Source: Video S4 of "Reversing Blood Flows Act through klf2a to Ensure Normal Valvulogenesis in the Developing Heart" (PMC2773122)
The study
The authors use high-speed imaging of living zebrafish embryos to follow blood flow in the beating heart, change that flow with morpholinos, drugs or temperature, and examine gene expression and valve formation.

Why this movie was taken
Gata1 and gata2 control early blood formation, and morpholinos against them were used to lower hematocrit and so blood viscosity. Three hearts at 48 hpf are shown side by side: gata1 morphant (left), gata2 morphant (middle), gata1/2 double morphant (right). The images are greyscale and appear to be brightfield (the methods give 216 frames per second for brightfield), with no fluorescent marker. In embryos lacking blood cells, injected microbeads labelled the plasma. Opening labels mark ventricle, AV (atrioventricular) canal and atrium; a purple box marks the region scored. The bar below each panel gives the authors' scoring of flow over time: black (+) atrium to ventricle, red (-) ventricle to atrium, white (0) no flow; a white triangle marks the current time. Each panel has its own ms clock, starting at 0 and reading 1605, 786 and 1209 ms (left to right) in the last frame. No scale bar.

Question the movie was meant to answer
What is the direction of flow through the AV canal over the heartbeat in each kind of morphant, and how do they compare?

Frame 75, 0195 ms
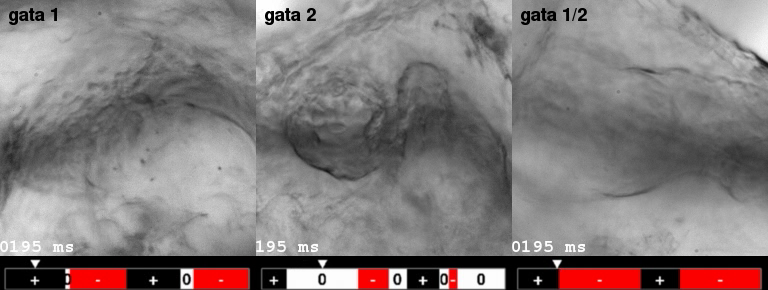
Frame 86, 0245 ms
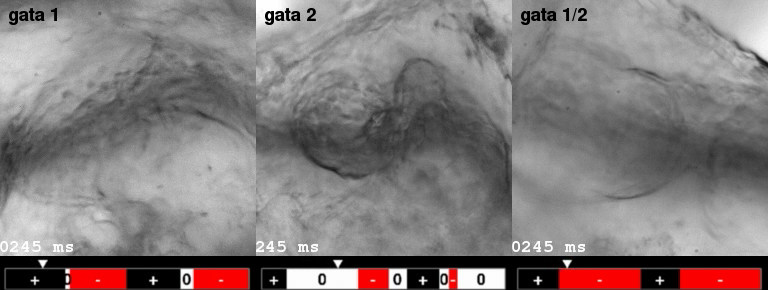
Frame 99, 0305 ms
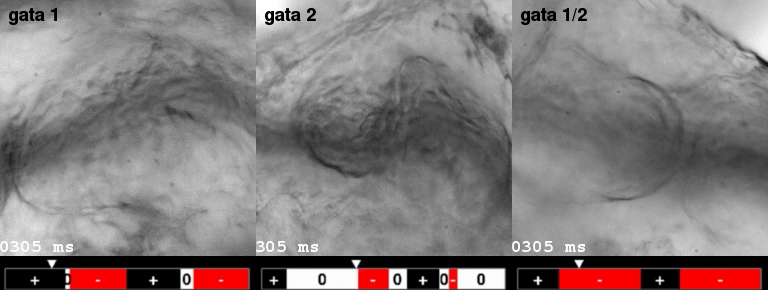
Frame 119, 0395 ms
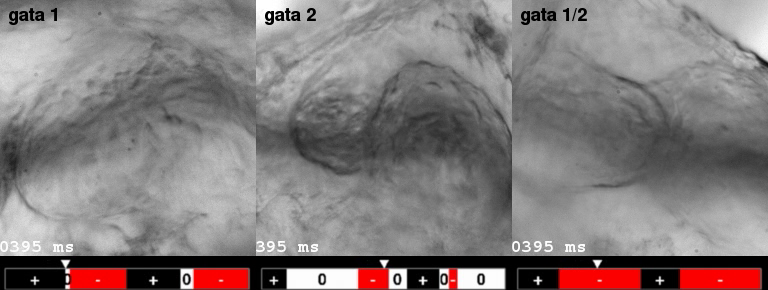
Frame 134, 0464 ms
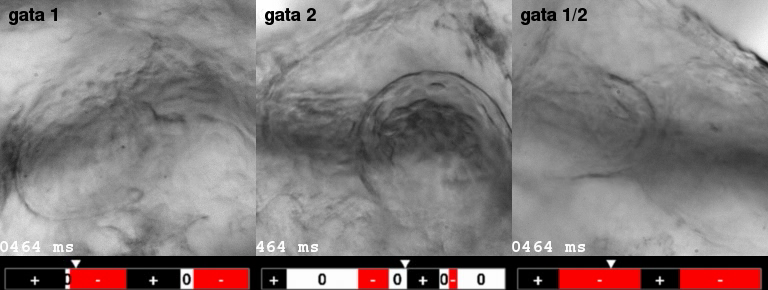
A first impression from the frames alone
Crowded canal tissue goes with no flow in one heart and with backflow in another. Seen: in gata2, pleated tissue packs into a dense plug during ventricular systole, with no flow scored. In gata1, the canal folds merge into a dense oblique band while reversal is scored and specks enter the atrium. Inference: bunching of canal wall and cushion tissue is not enough to seal. The seal may need thicker cushions, a tighter muscle ring or better timing. Overlapping walls in brightfield could make either canal look more closed than it is.

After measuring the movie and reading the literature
A narrowed heart canal can still leak
In one fish embryo heart with no blood cells and no valve leaflets, tracer beads moved back out of the canal between the chambers while it looked pinched; in another heart, with few blood cells, a pinched-looking canal was scored by the authors as having no flow, which I could not check independently.

Two tests the idea needs are missing. No movie resolves the 48 hpf lumen in either morphant, and my measurement of gata2 flow failed its positive control. "No flow" in gata2 is therefore the authors' score, and sealing is untested.

The observation itself holds, in one heart per condition. The named gata2 frames lie in scored no-flow and the gata1 frames in scored reversal. Pleated tissue fills the gata2 canal by eye in both plug periods. A dark oblique band crosses the gata1 canal in 2 of 2 beats, with ridge scores of 0.61 against 0.38 in forward flow.

The gata1 backflow is supported by beads, independent of the bar. While the band is present, 9 of 12 atrial-side tracks move away from the canal and none towards it; in forward flow 25 of 35 move towards it and 5 away. Two beads appear at the band and slow sharply, one from about 17 to 3 px per frame, as from a narrow opening. No bead was followed across from the ventricle, and three of the 12 tracks hardly move.

Several results weaken a clean contrast. Scored reversal in gata1 begins about 100 ms before the band, and the three early tracks do not show it. The gata2 plug is still packed when reversal is scored there, opening later, so crowding and scored flow are loosely tied even in one heart. The structures also differ: pleats in gata2, one edge with a paler funnel in gata1, which could be wall seen obliquely.

So the inference is partly supported: a canal that looks pinched in gata1 leaks. Why gata2 differs is open. Thicker cushions get no support from the paper's 72 hpf sections, where gata1 has the bulkier canal endothelium and gata2 about half the control cells, though that is a day later. Viscosity and the different tracers remain possible; canal patterning markers look normal in both.

The paper plots the flow and attributes regurgitation to a valveless constriction. Its sectioned hearts show narrow necks during reversal, and one ttna heart shows folds with no flow. The nearest opened work describes the canal as a sphincter needing enough jelly to close; medaka hearts also leak through a narrow valveless canal. This is a new example of a known principle, worth little more unless sections show that closure differs between the morphants.

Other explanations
These can act together, so likelihoods do not sum to 1.
1. Optical overlap: the gata1 band is canal wall seen obliquely, with no lumen bunching (about 40%). For: one smooth edge with a paler atrial-side funnel, unlike gata2's pleats. Against: two beads start fast there and slow sharply, as from a narrow opening. Needs optical sections; cannot be run here.
2. Tracer or scoring difference (about 30%): cells in gata2, beads in gata1; plasma could leak past cells in gata2. My attempt to measure gata2 flow failed its control. Against: the authors did score '-' elsewhere in gata2.
3. Viscosity (about 25%): thinner plasma leaks through a gap that thicker blood does not; the paper's estimates are 1 and 2.2. Against: controls, estimated at 9, reverse more than gata2.
4. Atrial filling carries the beads (about 20%). For: most tracked beads are some way from the canal. Against: the two fast starts at the band.

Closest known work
Nearest opened: PMC6463132, review of cardiac jelly. Same: canal acts as a sphincter, and enough jelly is needed for full systolic closure, with backflow when occlusion fails. Differs: largely chick and theory, no gata morphants.
PMC2773122 (opened, source): same hearts and flow; no comparison of canal folding.
PMC11346936 (opened): medaka, retrograde AV flow of about 1 mm/s attributed to lack of valves in a narrow canal; no tissue folding. It cites Bulk et al. 2016 on mechanisms of retrograde flow in the AV canal, which I did not open.
PMC3751826, PMC6831700 (abstracts only): zebrafish AV flow modelling; more retrograde flow after valve damage.
Left as new: only the side-by-side of apparent narrowing with scored leak or no leak in one gata1 and one gata2 heart.

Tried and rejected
Gata2 block matching: positive control failed, so its still plug is not evidence of no flow. gata2 darkness and texture: no separation of '0' from '-'. gata2 vertical ridge peaks near frame 65, mixing in moving walls. Fast-chain search: overlapping and false links, 51 atrialward chains even in '+'; only direction per track is used. Links near the lower ventricle wall followed folds and were excluded by region. gata1/2 canal lumen not readable. Optical sections of the lumen cannot be obtained from these files.

